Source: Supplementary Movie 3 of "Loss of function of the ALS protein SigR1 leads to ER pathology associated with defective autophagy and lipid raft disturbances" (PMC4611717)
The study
The authors reduce SigR1, an endoplasmic reticulum (ER) chaperone, with shRNA in cultured cells and test what this does to the ER, autophagy, vesicle transport, lipid rafts and calcium.

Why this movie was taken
It belongs to the ER-to-Golgi transport experiments in Cos7 cells, and the text cites it for the control cells. VSVG-GFP is a temperature-sensitive viral glycoprotein fused to GFP: it is held in the ER at 40-42 °C and can leave at 32 °C, the imaging temperature. Two panels, greyscale fluorescence: left labelled "vsvg", right "GFP". The right panel is probably GFP alone for comparison, but the paper does not say so. These experiments used laser photobleaching of a small area; whether and where bleaching occurs in this movie is not stated. Widefield imaging, one frame per second; clock 00:00 to 04:59 (read as min:s). Scale bar 10 µm.

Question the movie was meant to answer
How does the VSVG-GFP signal behave over about five minutes in a control cell, and how does it compare with the GFP panel?

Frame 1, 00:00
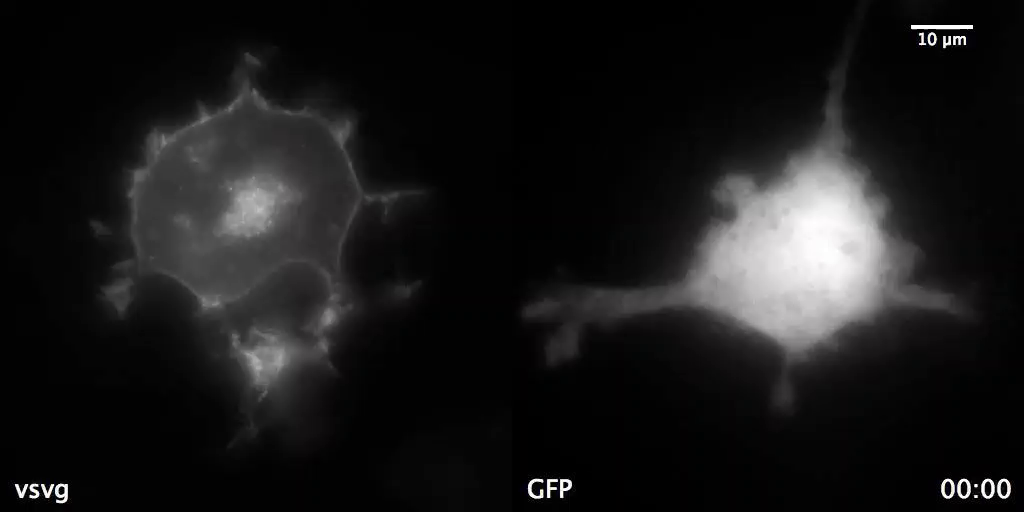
VSVG-GFP is a membrane cargo that reports the secretory route. At 40-42 °C it misfolds and the ER retains it. At 32 °C it folds, leaves in COPII carriers, passes through the Golgi and travels in post-Golgi carriers to the plasma membrane. SigR1 is an ER chaperone, so the study asks whether losing it slows this traffic, and this control cell should show the normal pace.

The cargo is already well along that route. It is concentrated in a granular central cluster, probably the Golgi, and it also outlines the cell edge and the thin surface projections, so some has reached the plasma membrane. The dimmer haze across the cell body could be cargo still in the ER or out-of-focus surface membrane, which widefield cannot separate. A single frame cannot show when export began, or how fast it is running.

The cell in the GFP panel, if it expresses GFP alone, carries a soluble protein with no sorting signal. GFP fills the body and its processes with no bright rim or Golgi-like cluster, and it looks brightest where the cell is probably thickest. Small dark spots are probably vesicles or other organelles that exclude it. Neither cell shows an obvious bleached patch yet.

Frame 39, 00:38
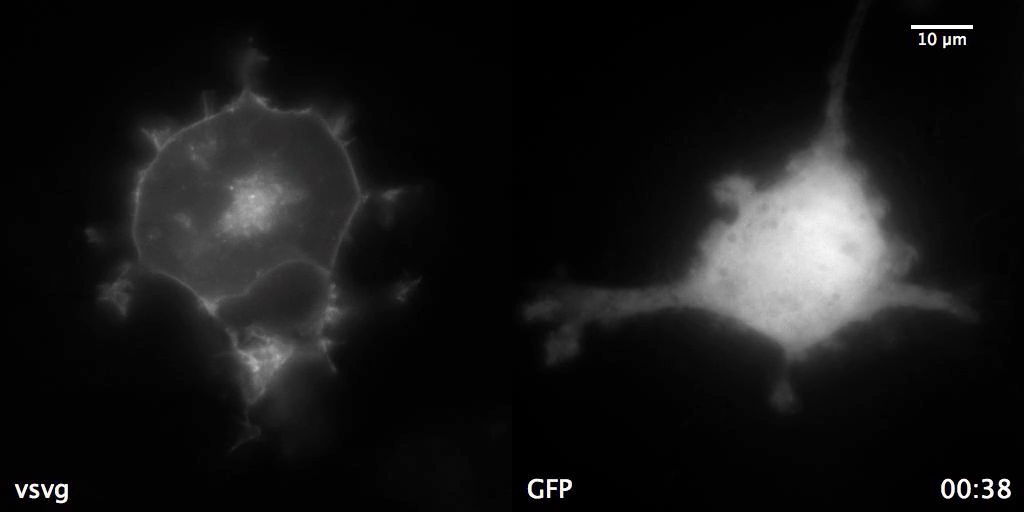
The VSVG-GFP cell keeps remodelling its surface while the cargo's overall distribution barely changes. Membrane carrying VSVG-GFP still marks the periphery, where some projections fan out or lengthen, a fine spike appears along the upper margin, and the long lateral projection becomes shorter or fainter. Actin-driven protrusion and retraction probably cause these changes, though some projections may simply move in or out of focus. They do not by themselves show that new cargo is arriving.

The central, probably Golgi, cluster stays in place and is not visibly emptied. That fits a pool in which entry and exit nearly balance, but slow traffic would look the same over 38 seconds. Small puncta are visible outside it, but I cannot follow any one from the cluster to the cell edge.

GFP still fills its cell without forming a cluster. Its slight, broad dimming is more likely imaging-related than transport. Neither cell shows a local bleached patch.

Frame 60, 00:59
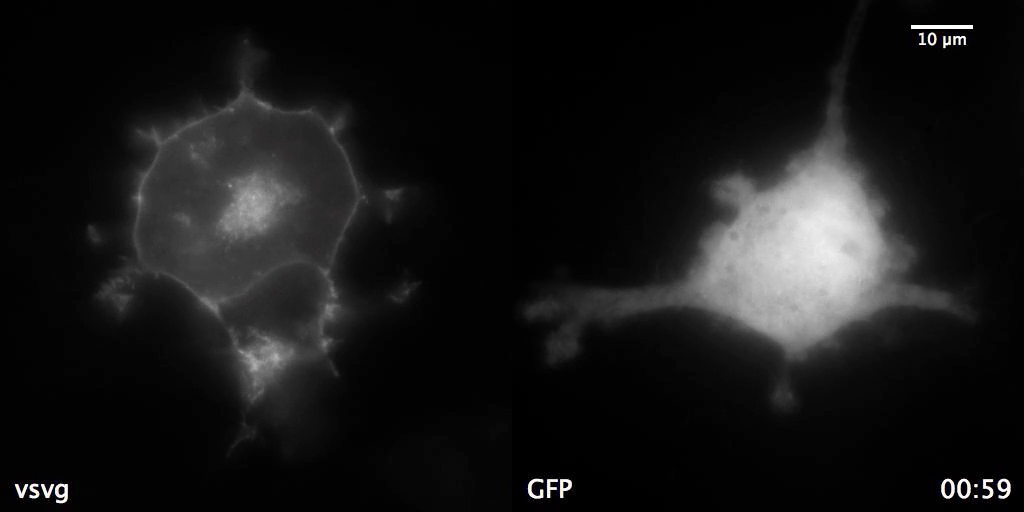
The VSVG-GFP cell keeps its cargo in the same places for another 21 seconds, with the probable Golgi cluster still granular and full and the surface still outlined. Cargo could be passing through this pool at a steady rate, since molecules that enter and leave in equal numbers produce no net change. Without a bleached area or a carrier I can follow, the frames cannot separate that from slow traffic.

The cell edge is the more active part: the fine spike on the upper margin shortens or leaves focus, and neighbouring projections change shape while the main outline holds. This fits short-lived, actin-driven protrusions rather than net spreading.

In the GFP cell, some of the small dark spots fade while one near the side of the body becomes sharper. These are probably organelles that exclude soluble GFP, moving within the cytoplasm or through the focal plane. GFP itself still shows no sorting, and its broad, slight dimming continues, as gradual photobleaching from imaging would produce.

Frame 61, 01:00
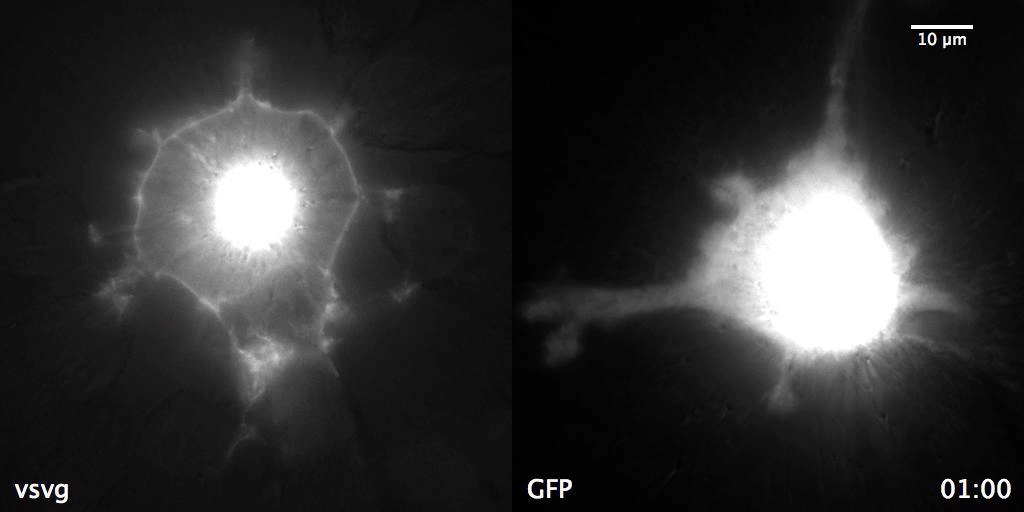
The cells have not suddenly gained cargo: a laser pulse is almost certainly striking both, probably the photobleaching step. A saturated disc appears within one second in both panels, far too fast for synthesis or trafficking to supply that much protein, and the cell outlines and projections hold their shape.

In the VSVG-GFP cell the pulse is centred on the probable Golgi cluster, so it should destroy GFP fluorescence there while leaving the unlit cargo pools largely intact. This breaks the ambiguity of the first minute, because a balanced pool hides its own flux, but unbleached cargo entering a darkened one would show. Return of signal could reflect ER-to-Golgi delivery, though cargo exchanging from unbleached Golgi or out-of-focus membrane could contribute.

In the GFP cell the pulse hits the thick cell body. Soluble GFP diffuses across a cell within seconds, so any local loss should even out quickly. The glare hides how much either cell has been bleached.

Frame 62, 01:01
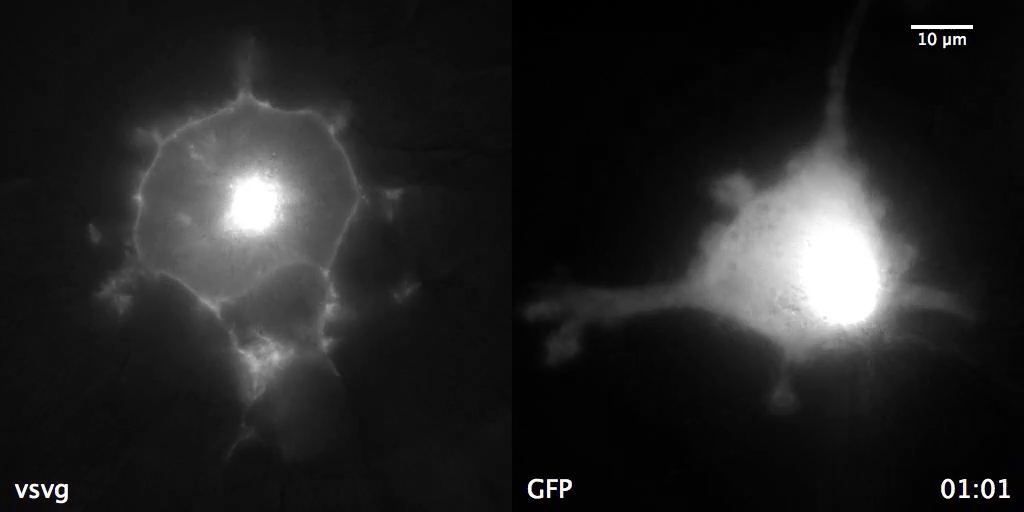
Laser-excited GFP is probably being destroyed in both cells, because the saturated area shrinks within one second while the cell outlines stay put. Bleaching under continued light would do this, since each molecule lost leaves fewer to emit. A pulse ending partway through the exposure would look similar, so the depth of bleaching remains unknown.

In the VSVG-GFP cell the glare contracts onto the probable Golgi cluster. Cargo at the cell edge and in the projections keeps its pattern, so surface VSVG-GFP appears largely spared. The fading haze around the spot is mostly lost glare, and cannot be read as cargo leaving.

The GFP cell keeps a larger saturated area on one side of its body. Diffusion may be feeding fresh soluble GFP into the beam, which membrane-bound cargo cannot match, but a thicker or brighter cell would also explain it. Its small dark spots reappear as the glare recedes, so these probable organelles have not visibly been disrupted. Recovery cannot be judged yet.

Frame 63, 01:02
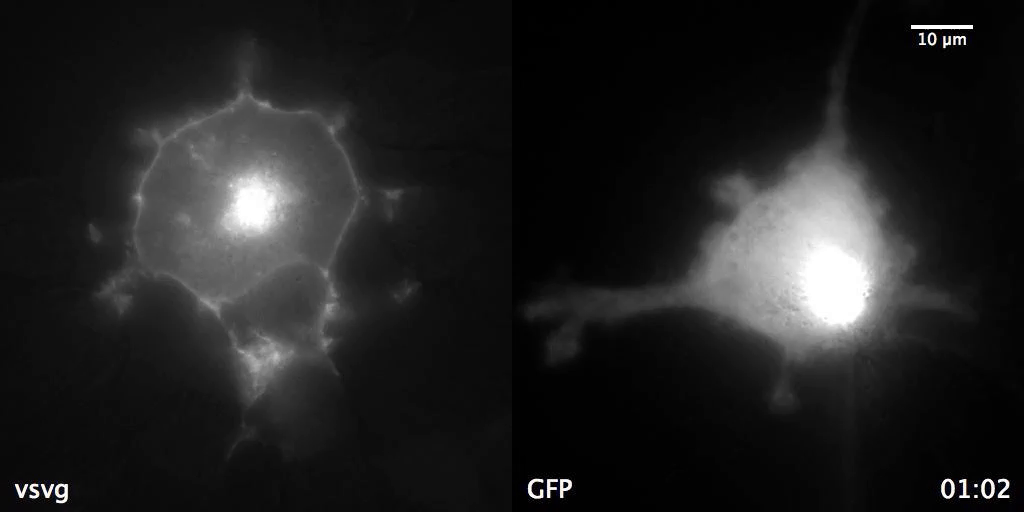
The laser is probably still destroying GFP in both cells, since the saturated areas persist and shrink again. This weakens the earlier alternative that the pulse had ended partway through the 01:01 exposure.

In the VSVG-GFP cell the glare over the probable Golgi narrows from about 7.6 to 5.3 µm, halving its area, and granular membrane reappears at its edge. The small illuminated pool is probably bleaching faster than its membranes can resupply it. The surface cargo keeps its pattern, as expected if membrane-bound VSVG-GFP exchanges too slowly to be depleted from a distance.

Soluble GFP keeps the larger saturated area, which contracts proportionally less, from about 14 to 11 µm. Diffusion feeding fresh GFP into the beam would do this, though so would a thicker, brighter cell body. The far side of the body is now about a tenth dimmer than before the pulse, even though glare can only add light there. That is better evidence for depletion at a distance: dark molecules leave the beam and bright ones enter, so bleaching one spot drains the cytoplasm around it. Recovery cannot be judged while the laser is on.

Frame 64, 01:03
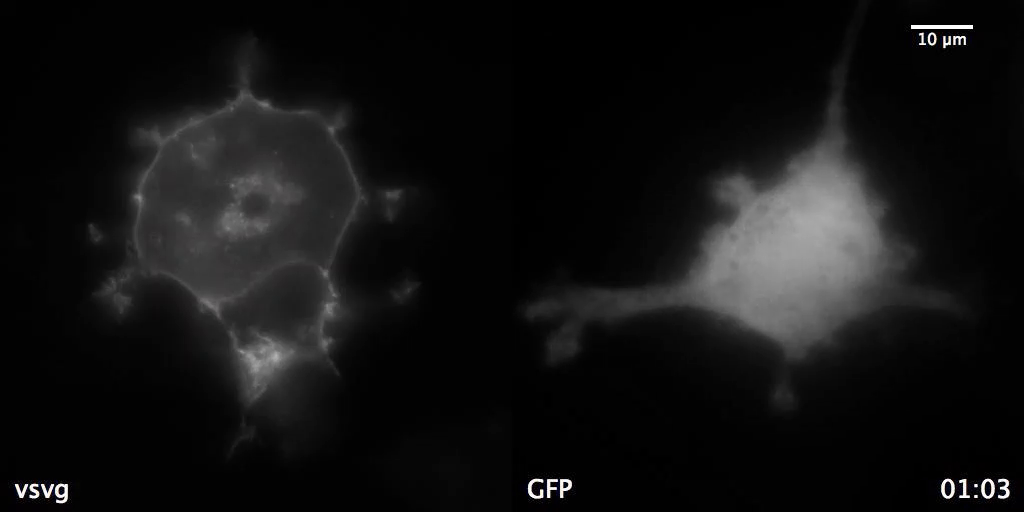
The laser has stopped, and the two proteins now differ in how they carry the loss. In the VSVG-GFP cell a sharp dark hole, 4-5 µm wide, sits where the probable Golgi cluster had been brightest, and the cluster as a whole has lost about half its signal above the cell haze. The granular cargo beside the hole survives but is about a quarter dimmer, probably from the fringe of the beam and the loss of out-of-focus light from the core, while surface cargo stays bright. VSVG-GFP, held in membranes, did not refill the hole within the pulse or the first second. The hole has dropped to about the level of the cell haze, so I cannot tell how much diffuse cargo there was bleached too.

Soluble GFP leaves no sharp hole but a broad gradient. It is down to about 57% of its pre-pulse brightness at the laser site and slightly lower in the short process next to it, 75-83% elsewhere in the body, and still above 90% across most of the long process on the far side. Bleached molecules have therefore already spread through much of the body, but mixing is not finished.

Recovery of the hole can now be followed, but the unbleached Golgi alongside could supply cargo as well as the ER.

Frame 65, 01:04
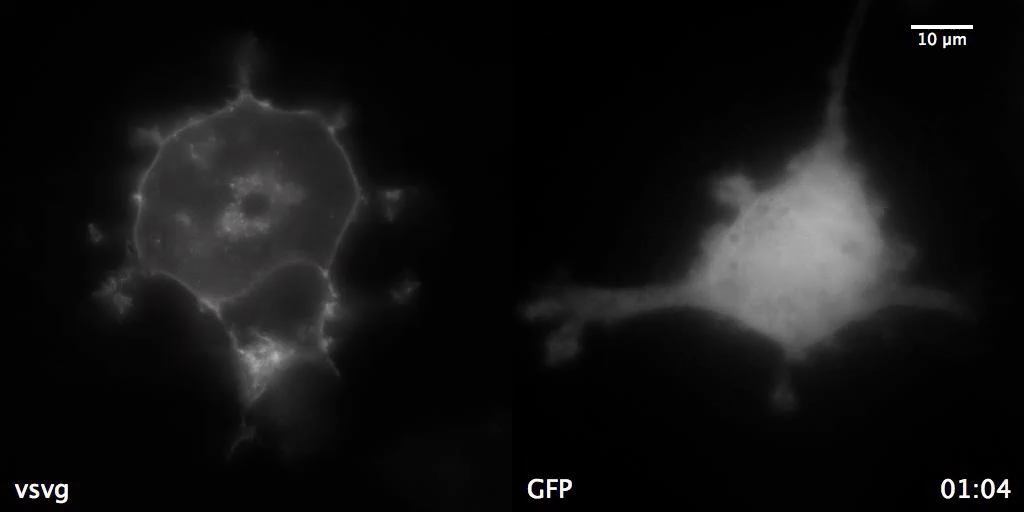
Soluble GFP is visibly still mixing. Within this second the laser site rises from about 57% to 67% of its pre-pulse brightness and the short process beside it begins to brighten, so the shallow gradient across the body flattens. That is the pace expected of a small protein diffusing freely through cytoplasm over several micrometres. Some of the rise could also come from GFP molecules returning from a temporary dark state, which GFP can do over seconds (PMC4169462). The small dark spots and a broader one near the side of the body keep their positions while the gradient fades around them, so they are more likely organelles that exclude GFP than bleached remnants.

VSVG-GFP has not measurably refilled the bleached part of the probable Golgi. The hole keeps its width and sharp edge, and the granular cargo around it is no dimmer. VSVG-GFP spans the membrane, so it can re-enter only by moving along connected membrane or arriving in carriers. One second is too short to say whether neighbouring Golgi elements are poorly connected or simply exchange more slowly than soluble protein mixes, and ER-to-Golgi delivery generally takes minutes.

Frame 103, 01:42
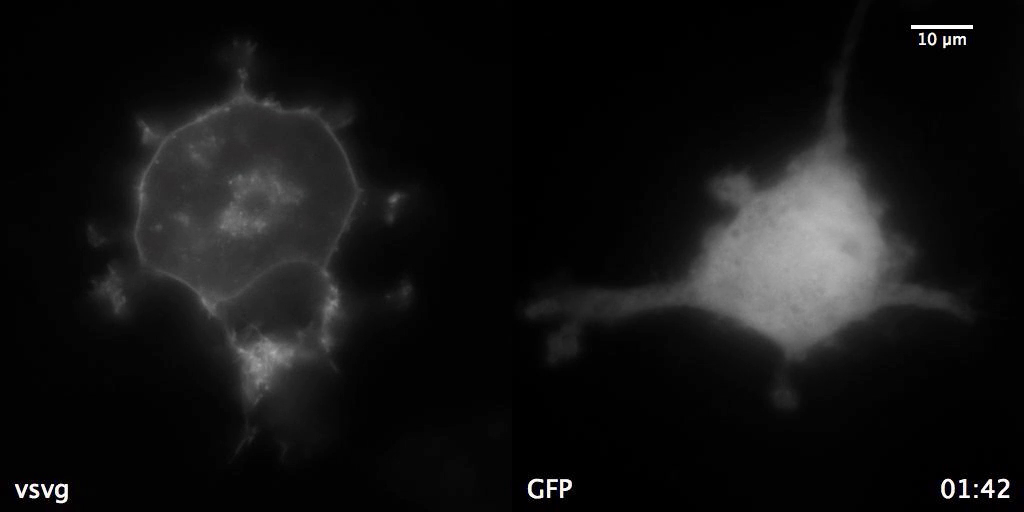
VSVG-GFP is re-entering the bleached membranes, gradually rather than in a burst. The hole begins to brighten within the first 5-10 s, remains clear for about 30 s, then softens until only a faint dark centre remains by 01:42. It has regained only about 15% of the signal it lost. It already looks shallow because it needs to match only its dimmer flanks, whereas this core was the brightest part of the cluster before the pulse.

The surrounding granular cargo does not dim as the hole fills, and the cluster's total signal above the haze rises by roughly a seventh. Exchange inside the cluster alone would leave that total unchanged, so some cargo probably came from outside it: ER-derived carriers, or ER and surface membrane lying above and below. Focus or GFP returning from a dark state could contribute, and I cannot follow a carrier into the hole.

Soluble GFP finishes mixing in this interval. The laser site matches the rest of the body by about 01:10 and the short process next to it by about 01:14. The long process on the far side then dims from base to tip over 30-40 s, as bright molecules diffuse out and bleached ones enter along a narrow neck. Its dark spots persist. The VSVG-GFP cell's projections keep remodelling, so it survived the pulse without obvious damage.

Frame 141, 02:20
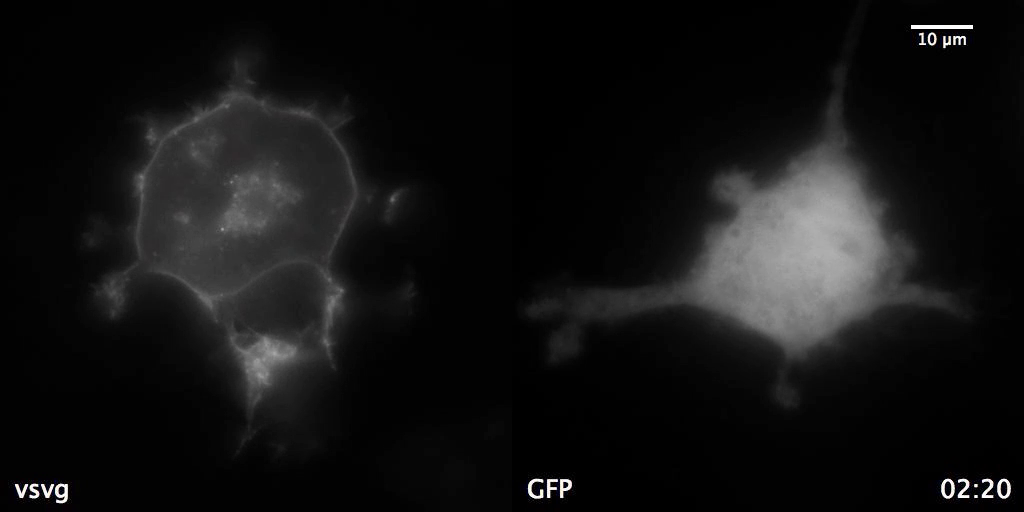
VSVG-GFP keeps returning to the bleached part of the probable Golgi, more slowly than before. The faint dark centre blurs further and is hard to pick out by 02:20, about 75 s after the pulse, when the hole is within a few percent of its flanks. It has regained only about a quarter of the signal it lost, so a vanished edge does not mean a restored core. Slowing is expected as the difference between bleached and unbleached membrane shrinks.

The cluster beside the hole dims by only about 2%, no more than the cell as a whole, so imaging bleaching explains it. The hole therefore fades because cargo enters it, not because its surroundings are drained, and the cluster's total signal above the haze is a little higher than at 01:42. That favours some supply from outside the cluster, but ER delivery, out-of-focus membrane and focus remain mixed together. Small puncta near the cluster could be carriers or endosomes, but I cannot trace their paths.

The same cell's projections still change shape, and a gap becomes clearer beside the bright lower membrane patch, probably as thin protrusions rearrange. Soluble GFP stays evenly mixed, with its broad lateral dark spot still in place.

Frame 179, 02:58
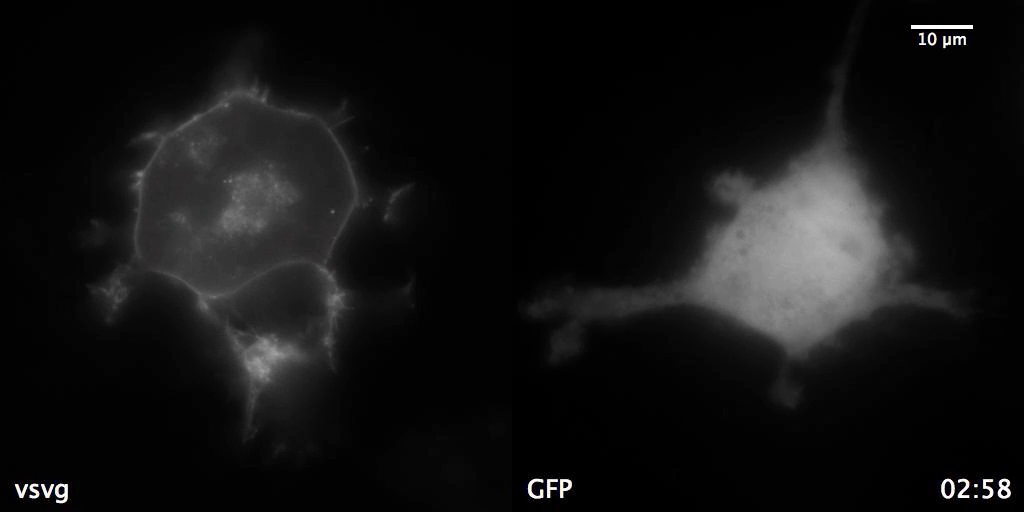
VSVG-GFP in the bleached part of the probable Golgi has caught up with its flanks: no dark centre stands out by 02:58, and the cluster keeps its place and granular texture. The core has still regained only about 30% of the signal it lost, and before the pulse it was half again as bright as those flanks, so bleached and unbleached cargo are not yet fully mixed. Recovery has slowed clearly but has not stopped, and a slow phase like this could include continued delivery as well as exchange.

A VSVG-GFP punctum near the lateral cell edge brightens gradually from about 02:20, is obvious by 02:33 and then stays almost still, within a fraction of a micrometre, to the end of the interval. It could be a post-Golgi carrier paused or tethered near the membrane, an endosome, or a structure that came slowly into focus. I see neither its journey from the Golgi nor a spreading flash of fusion, so it does not show delivery.

Surface spikes lengthen along the upper lateral margin, probably through actin-driven protrusion. Soluble GFP remains evenly mixed, while its small dark spots, probably organelles, sharpen slightly and the broad lateral one persists.

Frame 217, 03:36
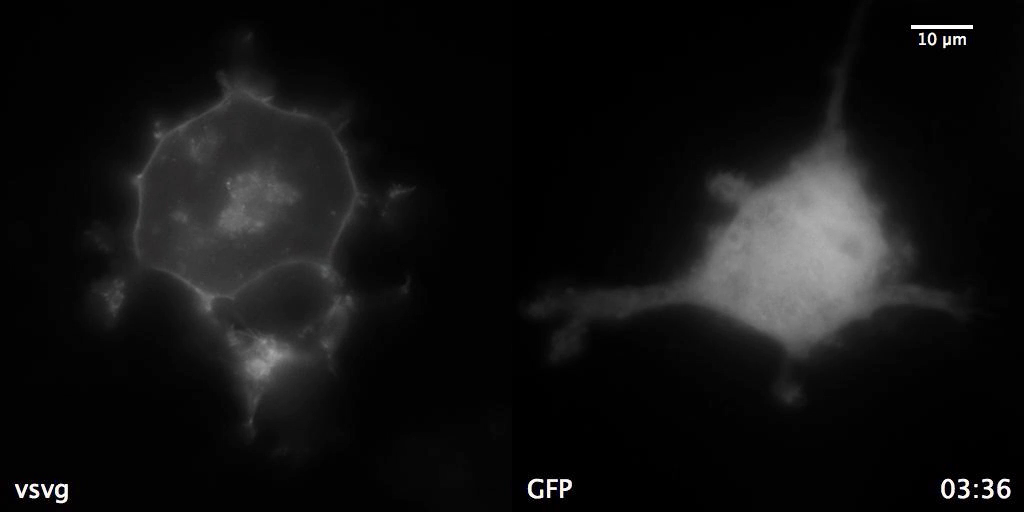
VSVG-GFP continues to recover slowly in the bleached core of the probable Golgi. The core is now slightly brighter than its flanks, moving back toward the centre-weighted pattern it had before the pulse, and has regained about a third of its loss. No dark centre returns, and the cluster remains granular and in place. Cargo is therefore still being exchanged or supplied, even though the cluster looks unchanged by eye.

The bright punctum near the lateral edge dims by about half over roughly 20 s with little movement, and a faint spot is still there at 03:36. A carrier fusing with the plasma membrane would typically lose its signal within about a second, often with a spreading flash. Partial dimming in place better fits drift out of focus, though bleaching or gradual cargo loss is possible. Two puncta beside the Golgi become one dominant spot, but I cannot tell fusion from overlap.

The surface changes most. Spikes on the upper lateral margin swing upright, then shorten into a compact knob, while a short projection rises at the top and a thin membrane edge extends into the lower gap. Actin turnover probably drives this.

Soluble GFP stays even. Its small dark spots soften, while the broad lateral one persists.

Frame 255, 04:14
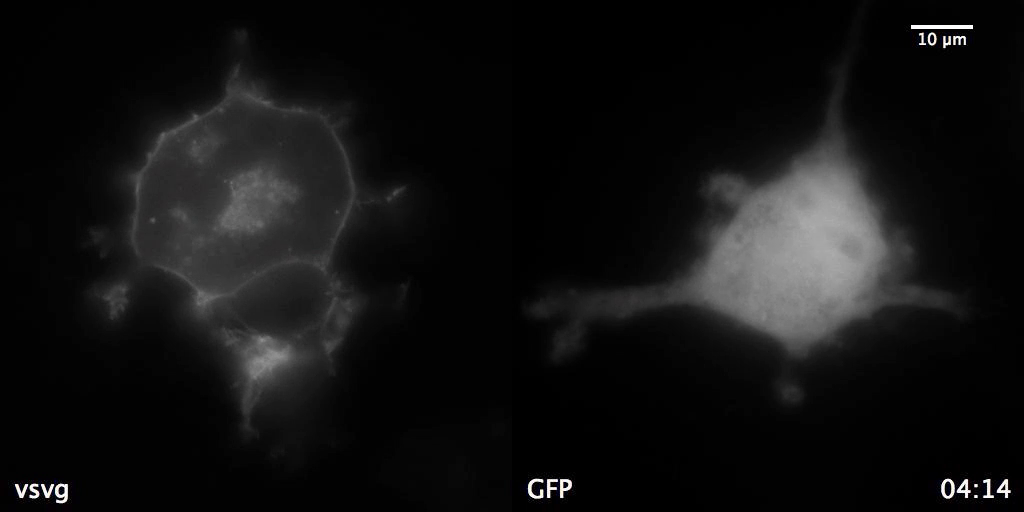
VSVG-GFP holds its overall distribution through this interval: the probable Golgi cluster stays granular and in place, with no dark centre returning. The bleached core is still gaining slightly on its flanks while imaging dims the whole cell, so exchange or delivery continues at a low net rate. It remains well short of its pre-pulse brightness more than three minutes after the pulse.

VSVG-GFP puncta stand out near both lateral edges by 04:14. One is probably the spot seen earlier: it stays faint in almost the same place, then sharpens again about a micrometre nearer the edge, which fits a structure moving through the focal plane. The other becomes sharp within one or two seconds at about 04:10. Either could be a post-Golgi carrier, but I see no path from the Golgi or fusion at the surface, so endosomes are equally plausible.

The cell surface keeps turning over. The compact knob on the upper lateral margin flattens into the edge, the top projection becomes longer or better focused, and the thin membrane edge in the lower gap loses definition. Actin-driven extension and retraction probably continue.

Soluble GFP stays evenly mixed. Several small dark spots sharpen again while the broad lateral one persists, so their earlier softening was probably focus rather than loss of organelles.

